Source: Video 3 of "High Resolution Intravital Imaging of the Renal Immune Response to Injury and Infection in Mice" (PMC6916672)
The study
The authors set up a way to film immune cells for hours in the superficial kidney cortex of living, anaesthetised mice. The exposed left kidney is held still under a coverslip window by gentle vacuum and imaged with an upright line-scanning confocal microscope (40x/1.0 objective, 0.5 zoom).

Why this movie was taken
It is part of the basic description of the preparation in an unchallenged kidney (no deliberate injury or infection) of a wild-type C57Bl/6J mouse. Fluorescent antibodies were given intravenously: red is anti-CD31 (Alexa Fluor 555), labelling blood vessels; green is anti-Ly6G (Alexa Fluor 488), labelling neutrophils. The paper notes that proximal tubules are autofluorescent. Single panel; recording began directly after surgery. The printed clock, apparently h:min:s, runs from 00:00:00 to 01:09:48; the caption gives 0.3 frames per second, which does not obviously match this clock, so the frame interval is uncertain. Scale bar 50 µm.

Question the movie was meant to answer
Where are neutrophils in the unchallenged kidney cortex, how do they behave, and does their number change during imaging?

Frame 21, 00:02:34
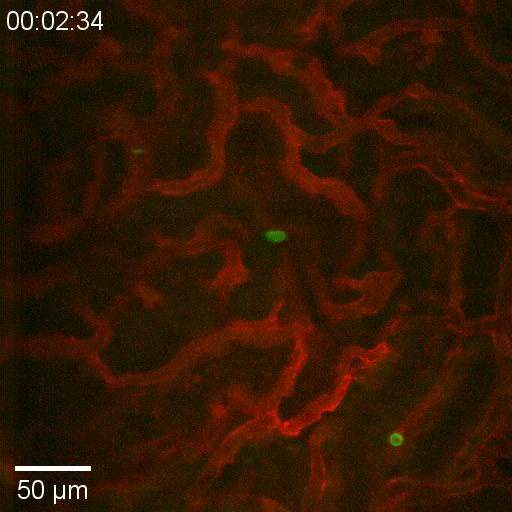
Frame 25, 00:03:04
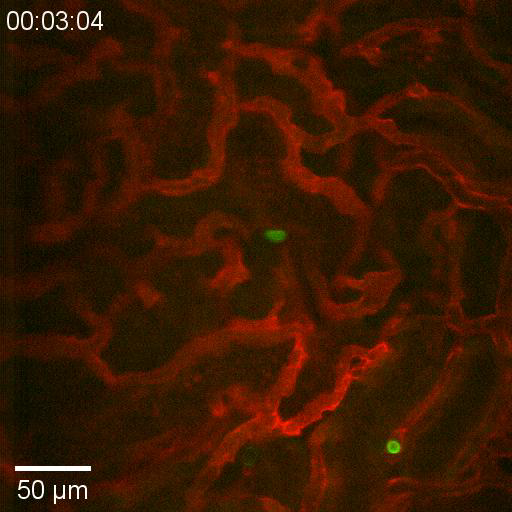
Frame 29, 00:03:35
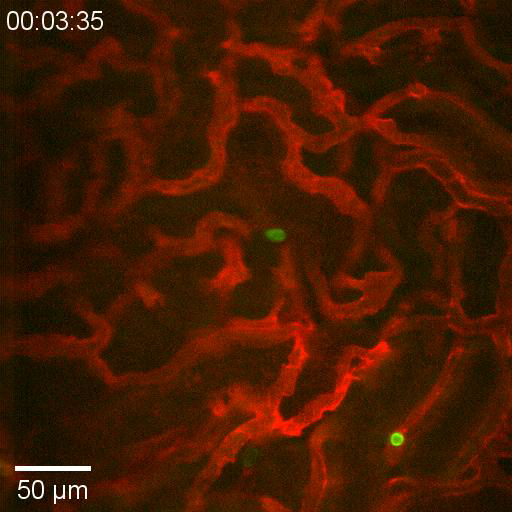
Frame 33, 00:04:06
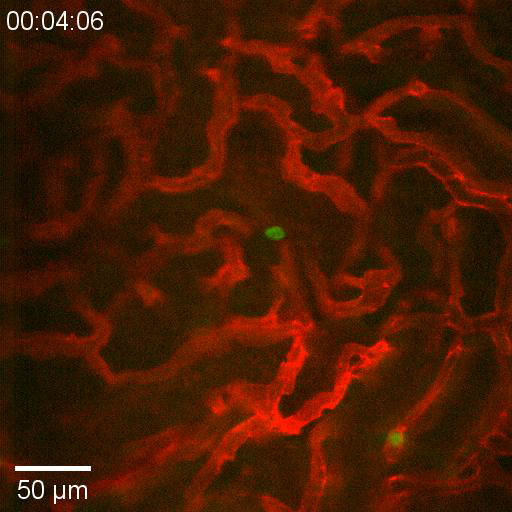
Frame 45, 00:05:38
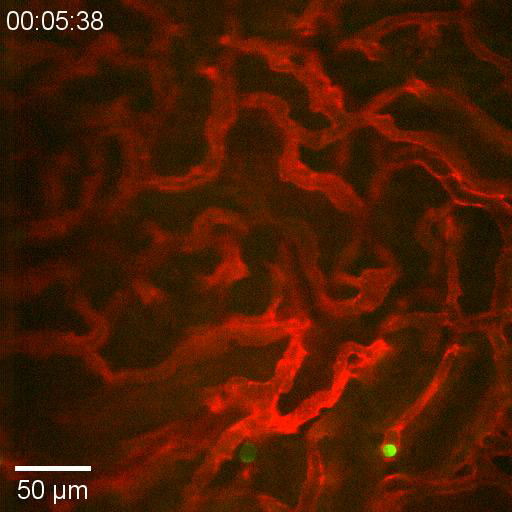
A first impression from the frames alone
A slowly labelled cell just outside the visible vessel probes it, then enters: possible return of a tissue neutrophil to blood. Seen: the oval profile gains Ly6G signal over minutes while the nearby round neutrophil labels quickly. No CD31 wall is visible around it in frames 45-140. It stretches toward the wide vessel and withdraws at about frames 66-81. From about frame 140 it pushes a narrow front into the vessel, brightens, draws its body in and is gone at frame 150. The notes favoured a cell crawling to the mouth of an unseen branch. Inference: poor antibody access, no visible wall and a narrow front also fit a cell outside the lumen moving back in (intravasation). Reverse migration of neutrophils is known in other inflamed tissues; it would be surprising in a resting kidney. A stagnant or out-of-focus branch remains at least as likely.

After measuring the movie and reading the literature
Slow-stained immune cell squeezes into a kidney vessel
In one mouse kidney with no deliberate injury, one immune cell that took up the injected antibody late sat beside a blood vessel for about 17 minutes and then moved into its outline; it was more probably leaving a poorly flowing side capillary than returning from the tissue, but this movie cannot settle it.

The decisive test is missing: with one plane, no luminal dye and no neutrophil reporter, nobody can say from this movie whether the cell was inside a vessel before it entered the wide one. The one wall test possible went against my favoured reading, because no CD31 rim is resolved around the cell.

What is seen is one event by one cell. An oval leukocyte beside a wide cortical vessel gains antibody signal slowly, reaches towards the vessel and withdraws, then at frames 140-149 pushes a narrower front across the vessel edge, follows with its body, and is gone a frame later. Part of the earlier reach is shared tissue motion. A round neutrophil reaches half its signal at frame 21; the oval does so at frame 37, about two minutes later, and ends at under a third of the brightness. Focus alone is a poor explanation.

The new evidence is in the red channel. A small CD31-positive patch behind the cell's tail is the last to stain of 685 stained tiles, and still the last of 684 after drift correction. A faint band joins it to a lower vessel, faint CD31 structure is visible there late in the movie, and the patch fades as the cell leaves. Two antibodies arriving late at one place would fit a side branch with little flow. I favour that at about 60%.

Several measurements speak against it. About a third of the patch's rise is a step at frames 32-36, after a focus jump, so a red object may have arrived there. The patch moves and changes shape, was picked after seeing the map, and no open channel appears once the cell has gone. The waist is about 7 µm by one threshold but hardly present by another, so it does not decide between a capillary mouth and a pore. Re-entry from tissue keeps about 20%, crossing in projection about 15%.

Identity is open too: the listed clone is RB6-8C5, which also binds Ly6C-expressing cells.

The source paper reports neutrophils scanning capillaries; its Figure 2 includes a green oval here without comment, and Figure 1 shows only the set-up. The nearest paper describes leukocytes crawling in kidney capillaries without diapedesis; stalling neutrophils are known in brain and reverse transmigration in inflamed tissue. One other movie, sparsely searched, showed no repeat. What remains new is a single case, and a caution against reading slow labelling as a tissue location.

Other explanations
1. Cell outside the lumen entering the vessel (intravasation / reverse transmigration), about 20%. Seen for: no resolved wall on the tubule side, slow dim labelling, probe then narrow front (4-7 µm by half-maximum), gone in one frame. Against: late CD31-positive structure behind the tail; a broad body waist (about 7 µm by fixed threshold); brightening starts before entry; dim cells also occur elsewhere. Untested: position relative to endothelium and basement membrane.
2. Crossing in projection, in a capillary above or below the wide vessel without joining it, about 15%. For: single plane; overlap does not prove a shared lumen. Against: shape change near the edge and disappearance within 7.7 s suggest release into flow, though leaving the focal plane would also do it.
3. Slow labelling caused only by defocus, under 5%. The round cell is sharp while the oval is dim and the oval rises smoothly; a local depth difference is not excluded.
4. Identity (crosses the others): clone RB6-8C5 also binds Ly6C-expressing leukocytes, so the dim cell could be a monocyte. This would explain the low plateau, not by itself the late onset. Untested.

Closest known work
Nearest: PMC3898614 (passages opened, Carlin 2013). Same: leukocytes crawling in kidney cortex capillaries, monocytes at rest with a mean dwell of 9 min, neutrophils inside capillaries after TLR7 stimulation, no diapedesis seen. Left as new: only this single case of a late-labelled cell beside a late-stained patch that then enters a wider vessel.
PMC6916672 (source; passages opened): same movie; intravascular scanning only.
PMC11537984 (passages opened): Ly6G-labelled neutrophils stalled in brain capillaries narrower than the cell in Alzheimer's-model mice. Same kind of event as the favoured reading; different organ.
PMC4504024 (passages opened): neutrophil reverse transmigration in inflamed cremaster venules; same direction as the rival, but inflamed tissue.
PMC7753044 (passages opened): reverse transmigration in LPS-inflamed brain, seen with a neutrophil reporter.
PMC6277681 (passages opened): review; calls reverse transmigration contentious.
PMC3056712 (passages opened): RB6-8C5 binds Ly6C-expressing leukocytes.
PMC8284598, PMC7190919, PMC10909409 (search summaries only): reverse migration in aged or leaky venules; constitutive neutrophil retention in glomeruli.

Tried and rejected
Global drift as cause of the probe: about 1.2 px, though the local edge moved about 4 px, so it explains part at most. Defocus as sole cause of slow labelling. Drift or defocused frames as cause of the late patch: still latest after correction (1 of 684), but about a third of its rise is a step at frames 32-36. Brightening as proof of contact with fresh plasma: it begins before entry. Other green cells using the same spot: none after frame 150 in the maximum projection, so no second case supports a usable branch there. A narrow waist as proof either way: its width and even its presence depend on the threshold. The round-cell numbers in checks used a wrong box and are not used; corrected in a check. Red brightness drops field-wide near frame 57, so red kinetics were fitted only before it.

